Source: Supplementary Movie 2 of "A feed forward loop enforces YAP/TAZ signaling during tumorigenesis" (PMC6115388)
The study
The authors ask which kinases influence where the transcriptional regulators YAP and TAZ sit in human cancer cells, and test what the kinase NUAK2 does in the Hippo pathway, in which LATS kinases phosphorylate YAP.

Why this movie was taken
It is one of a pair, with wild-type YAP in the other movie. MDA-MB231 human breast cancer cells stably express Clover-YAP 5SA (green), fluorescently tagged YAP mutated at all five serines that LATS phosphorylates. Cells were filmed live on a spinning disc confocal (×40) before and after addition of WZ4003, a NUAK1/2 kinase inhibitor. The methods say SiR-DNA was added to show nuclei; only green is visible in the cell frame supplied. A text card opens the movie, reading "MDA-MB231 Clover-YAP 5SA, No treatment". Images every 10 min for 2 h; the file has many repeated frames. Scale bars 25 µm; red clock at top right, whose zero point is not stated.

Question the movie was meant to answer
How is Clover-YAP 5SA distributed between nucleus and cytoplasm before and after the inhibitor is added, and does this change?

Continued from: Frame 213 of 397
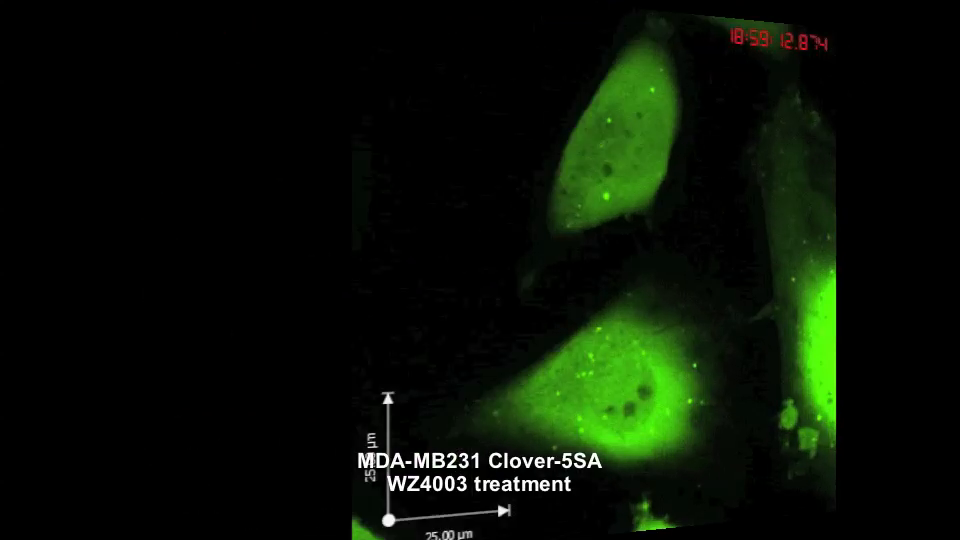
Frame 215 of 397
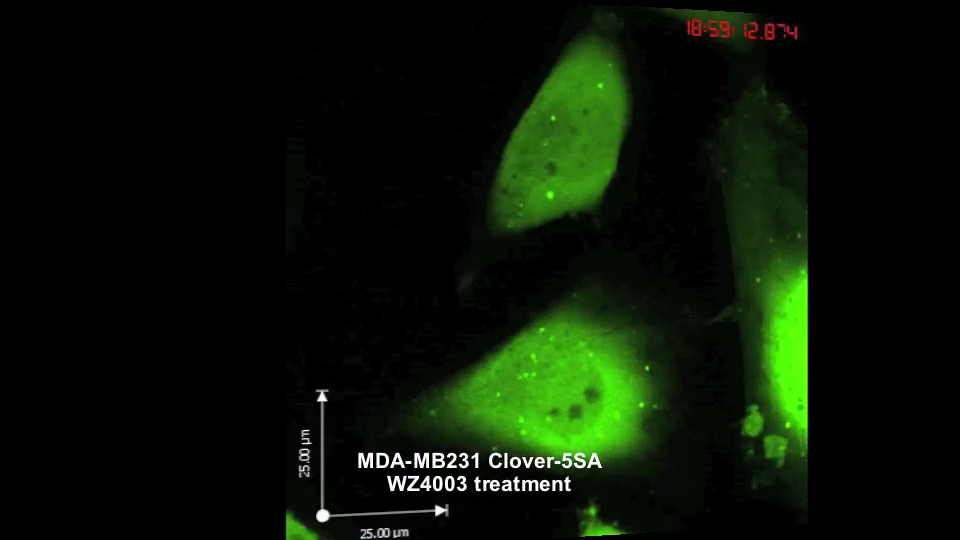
The cells are still at 18:59:12 while their picture finishes turning, so Clover-YAP 5SA has not moved and no response to WZ4003 can be read from this interval. The flatter view slightly changes my reading of the narrow cell: its interior looks a little dimmer than the cytoplasm at its base, so "nearly even" may have overstated the balance. Its nuclear border is still too vague to be sure. The broader cell keeps its brighter crescent of cytoplasm beside the nucleoli.

The saturated neighbour has a thin side projection of several micrometres pointing toward the broader cell, perhaps a small protrusion or a retraction fibre. The rounded bodies beside it, roughly 4–5 µm across, carry Clover signal and could be blebs, shed cytoplasm or fragments of a dying cell. With no earlier frame of this field, none of these can be credited to the inhibitor.

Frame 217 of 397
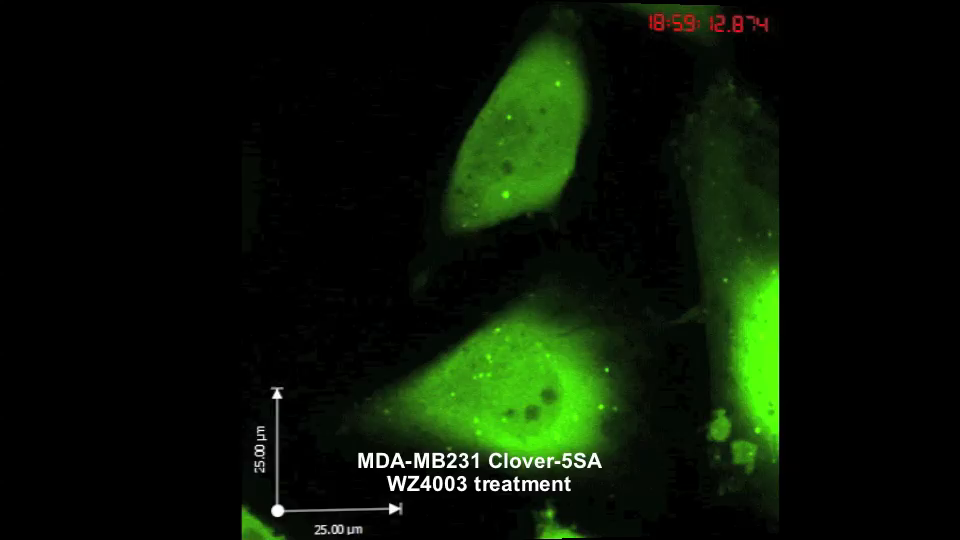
The cells are still at 18:59:12, with only the picture sliding and flattening, so Clover-YAP 5SA has not moved and this interval holds no response to WZ4003. The dots, nucleoli and fine edge processes keep their places relative to one another. The broader cell still has less 5SA in its nucleus than in the cytoplasmic crescent beside its nucleoli.

The steadier view adds one point about the saturated neighbour. A much fainter, broad sheet with a ruffled far end adjoins its bright body, and the side projection arises from that sheet's edge. It is probably the same cell's thin lamella, where a shallow layer of cytoplasm gives little signal, although a separate, weakly expressing cell lying alongside cannot be excluded. If it is lamella, this cell has kept a spread, ruffled edge at this time point, but whether NUAK inhibition alters it needs later images.

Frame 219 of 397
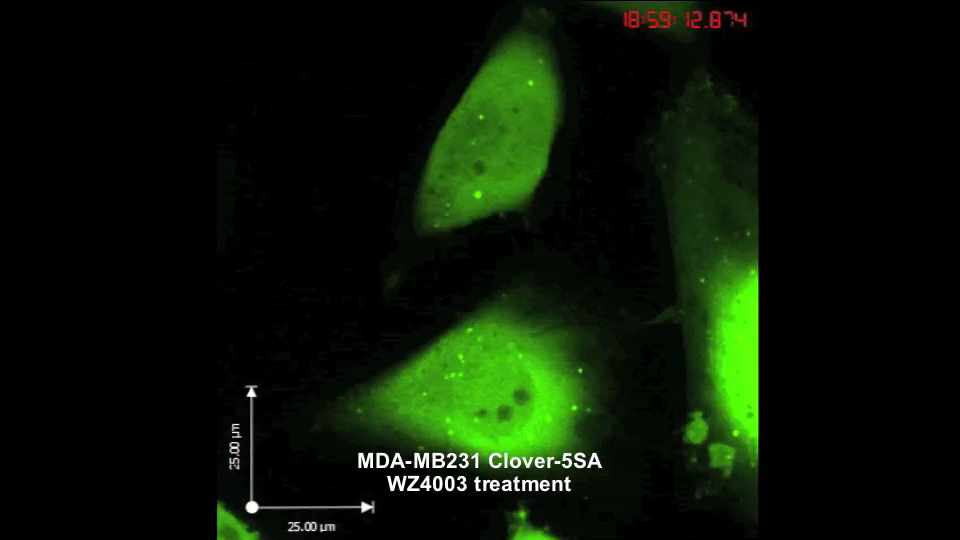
The cells are still at 18:59:12 while the picture slides into place, so Clover-YAP 5SA has not moved and no response to WZ4003 can be read. Nucleoli, dots and edge processes all keep their relative positions, and the broader cell's nucleus remains dimmer than its crescent of cytoplasm.

This held view does suggest that the broader cell spreads further than its bright body implies. A few compact dots lie just beyond that body on the nucleolar side, within a very faint haze, so they are probably in a thin lamella where diffuse 5SA is too shallow to register well. Dots that stay bright there must be locally concentrated, which fits vesicles or YAP-rich assemblies better than simple cell thickness, but does not separate the two. Later fading at this margin could therefore mean thinning or retraction rather than YAP leaving the cytoplasm.

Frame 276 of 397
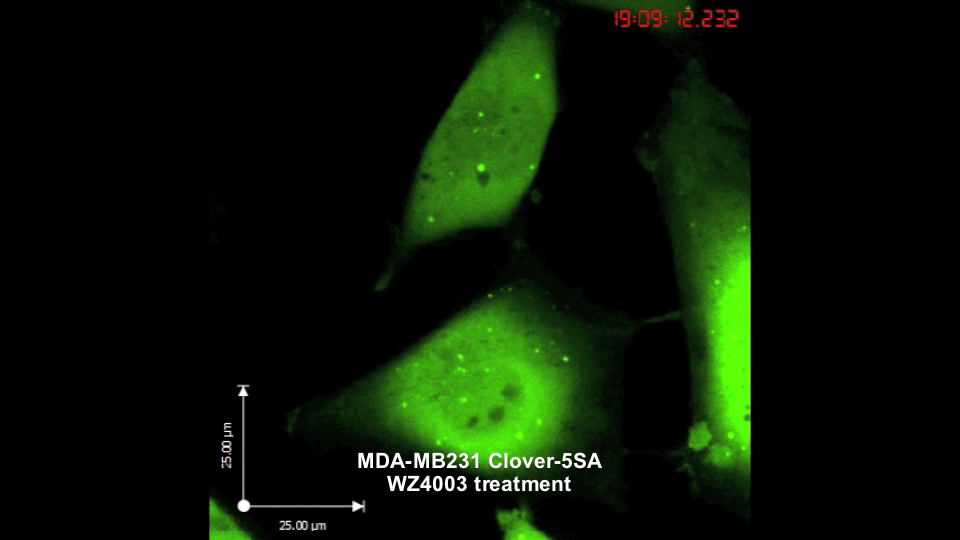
Over the 20 minutes from 18:49 to 19:09, Clover-YAP 5SA shows no relocation in the broader cell: its nucleus holds near 0.8 of the cytoplasmic crescent at all three time points. Steady import, export and binding would fit, as expected without LATS sites. The 18:49 image precedes the 18:59 one already shown, so the unfilmed gap after the untreated series is about 30 minutes. The narrow cell's nucleus cannot be outlined. The dim, mottled patch in its middle holds bright dots and small dark holes, so it is probably organelle-rich cytoplasm that excludes some YAP.

At 18:49 the broader cell's lamella is sharply edged and strands link it to the bright neighbour. It is much fainter at 18:59 and partly returns at 19:09, now reaching the narrow cell's base; a changing section height is likelier than collapse and recovery. The upper strand persists, probably an adhesion or retraction fibre. The rounded bodies lie where the neighbour had a ruffled margin and then change shape, favouring ruffles or blebs over dying-cell debris.

The narrow cell loses its ragged lower corner and draws out a thin tail, within the untreated cells' range of remodelling.

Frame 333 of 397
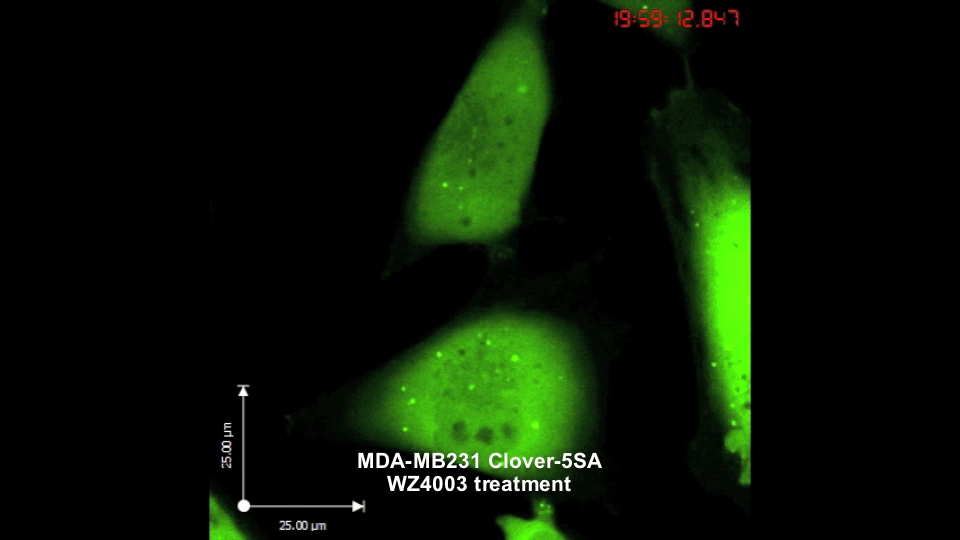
Through 70 minutes of filming in this field, Clover-YAP 5SA makes no move into or out of the broader cell's nucleus, which stays near 0.8 of its cytoplasm, now brighter on both sides of it. In the narrow cell a mottled, dot-filled patch becomes a more obvious dim zone. The broader cell has a similar zone outside its nuclear border, so this is probably gathered organelles displacing cytosol, not a nucleus losing YAP. Stability fits a YAP that LATS cannot phosphorylate.

The broader cell's nucleus probably rotates: between 19:09 and 19:49–19:59 its three nucleoli turn by about 40°, from a diagonal into a level row, with the one nearest the bright neighbour swinging away from the narrow cell. Cytoskeletal forces on the envelope are the likely cause. Its strands to the neighbour thin; the lower is gone by 19:39 and the upper, a broken trace then, by 19:49, while its lamella fades and its body looks rounder. The neighbour's upper lamella draws back about 6 µm, leaving a thin retraction fibre by 19:59. Weakened adhesion or altered myosin tension under WZ4003 is possible, but section height explains part of the fading, and untreated cells also retracted.

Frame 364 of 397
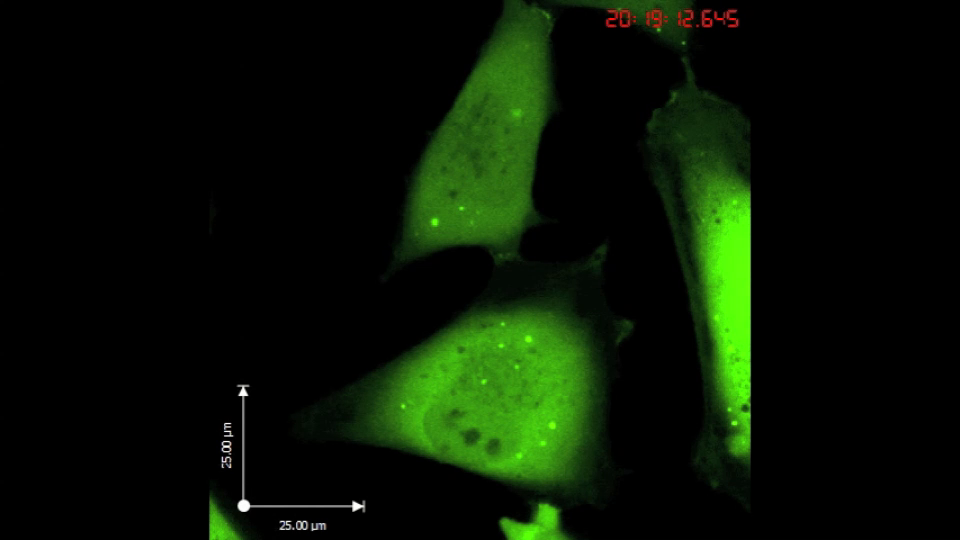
After 90 minutes of filming in this field, Clover-YAP 5SA still holds its distribution: the broader cell's nucleus stays slightly dimmer than the cytoplasm around it, at about 0.85, now with a distinct border beside the nucleoli. The mottled zone on its far side lies outside that border, so it is cytoplasm. In the narrow cell the equivalent zone is still dim while its true nucleus remains hard to outline, so that cell says little. Persistence through changing focus and shape supports a stable balance of transport and binding that does not need LATS-site phosphorylation.

The broader cell's lamella is clearer again, still reaching the narrow cell's base, and by 20:19 it carries small ruffled tufts at the margin facing the bright neighbour. Its earlier fading and rounding were therefore probably mostly section height, not lasting loss of adhesion under WZ4003. The neighbour's drawn-back edge also forms a ruffled rim, so actin protrusion continues in the treated recording.

The three nucleoli do not swing back. They pass through the level row into the opposite diagonal, turning about 35° further in the same sense by 20:19. One-way turning suggests a sustained torque from the cytoskeleton, without visible YAP relocation.

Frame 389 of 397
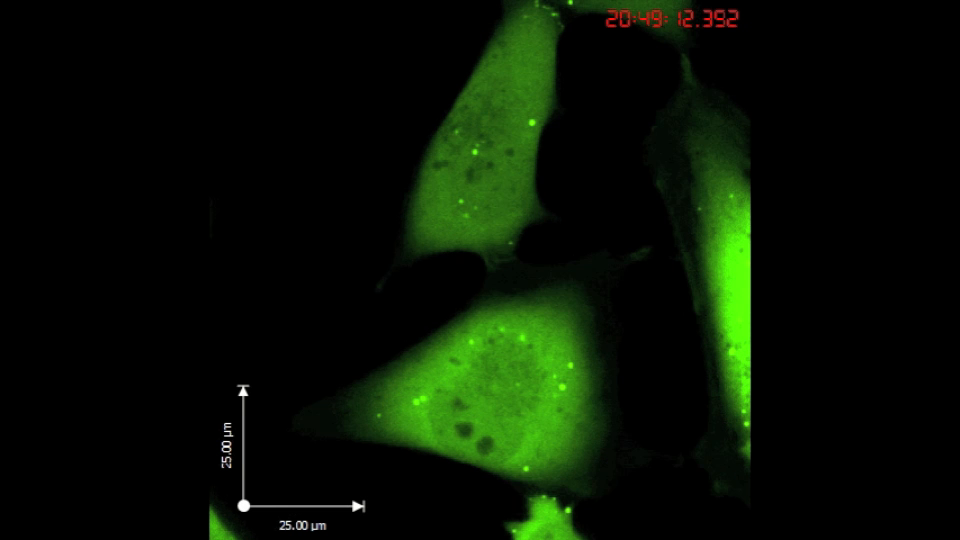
Clover-YAP 5SA completes two hours of filming in this field without loss from the nucleus. The broader cell's nucleus stays slightly dimmer than its cytoplasm, at roughly 0.85–0.9 compared with 0.8 at the start, with a border distinct at 20:29 and 20:39 and softer at 20:49. The narrow cell shows dark patches, probably nucleoli, and at 20:39 a faint nuclear edge with little difference across it, so its distribution is probably close to even. In the paired wild-type movie, the same inhibitor is followed by a fall of the nuclear signal from about 0.8 to 0.45 of the cytoplasm within 50 minutes. The contrast fits transport that responds to WZ4003 only when the LATS sites are present.

The cells still protrude. The broader cell's flank tufts disappear, yet by 20:49 its upper corner extends a thin process about 10 µm toward the bright neighbour, ending in a small tuft. A faint bridge of lamella also joins the two cells lower down from 20:39, enclosing a rounded gap, so they are probably regaining contact. A cell below advances a broader front by 20:29. The drug has therefore not abolished spreading.

The broader cell's nucleoli turn roughly 20° further the same way, so its nucleus has probably rotated about a quarter turn since 19:09.

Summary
YAP shuttles between cytoplasm and nucleus, where it partners TEAD factors. From other work, LATS phosphorylation of five serines favours YAP's cytoplasmic position and degradation. The 5SA mutant lacks those serines, so NUAK inhibition acting through LATS should not relocate it.

In two untreated cells (16:28–18:18), Clover-YAP 5SA filled both compartments but stayed dimmer in the nuclei, at about 0.8 of the cytoplasm beside them. That ratio rose to about 0.9 by 17:28 and returned by 18:08. It rose as the cells' bright area shrank and their mean signal held, so the optical section probably changed height. Both cells crawled, and their ruffles broke up and regrew.

A different field, under the WZ4003 caption, ran from 18:49 to 20:49. The broader cell's nucleus began near 0.8 of its cytoplasm and ended at 0.85–0.9, with no loss. The narrow cell's nucleus was hard to outline; its dim, mottled patch is probably organelle-rich cytoplasm. The broader cell's nucleus probably rotated about a quarter turn. Its strands to the bright neighbour were lost by 19:49, and it extended a new process by 20:49. The distribution therefore probably reflects transport and binding in balance without LATS-site phosphorylation, while cell edges continued to remodel.

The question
Clover-YAP 5SA was in both compartments before and after the inhibitor, modestly lower in the nucleus wherever the nuclear border could be read, and it did not leave the nucleus during either sequence. Frames 25 and 198 show the baseline; frames 276 and 389 show early and late treatment. The paired wild-type movie shows that a response can be seen in this way: its nuclei fell from about 0.8 to 0.45 of the cytoplasm within 50 minutes of the first treated image, then stayed low.

Three things limit the answer. The treated cells are different cells. The moment of drug addition is not marked, and about 30 minutes before 18:49 are unfilmed; the wild-type movie has a similar gap and its loss still unfolded on film, so a missed early shift is less likely but not excluded. Only one treated nucleus is clearly readable, through a varying section and without visible SiR-DNA.

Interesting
1. YAP 5SA is not concentrated in the nucleus, although LATS cannot phosphorylate the mutated sites. Its untreated ratio is close to that of wild-type YAP in the paired movie (about 0.7–0.8), whereas in fibroblasts 5SA was mainly nuclear and left the nucleus more slowly (PMC6035388). Export, cytoplasmic partners such as angiomotins, limited TEAD binding or overexpression could explain this. I am fairly sure of the pattern, not the cause. Leptomycin B, angiomotin knockdown or TEAD overexpression, measured against SiR-DNA, would test these.

2. Bright cytoplasmic dots occur in both fields and rearrange between time points. They could be lysosomes holding Clover, vesicles or YAP-rich condensates. I am sure they exist and unsure what they are. LysoTracker, faster imaging, photobleaching recovery and a Clover-only control would separate these.

3. The broader cell's three nucleoli turn steadily in one sense, from a diagonal at 19:09 through a level row near 19:50 to the opposite diagonal, about 90° by 20:49, without YAP leaving the nucleus. Cytoskeletal forces probably turn the nucleus; I am fairly sure it rotates, and whether WZ4003 matters is unknown. Z-stacks of the same cells before and after drug, with blebbistatin or dynein inhibition, would test this.

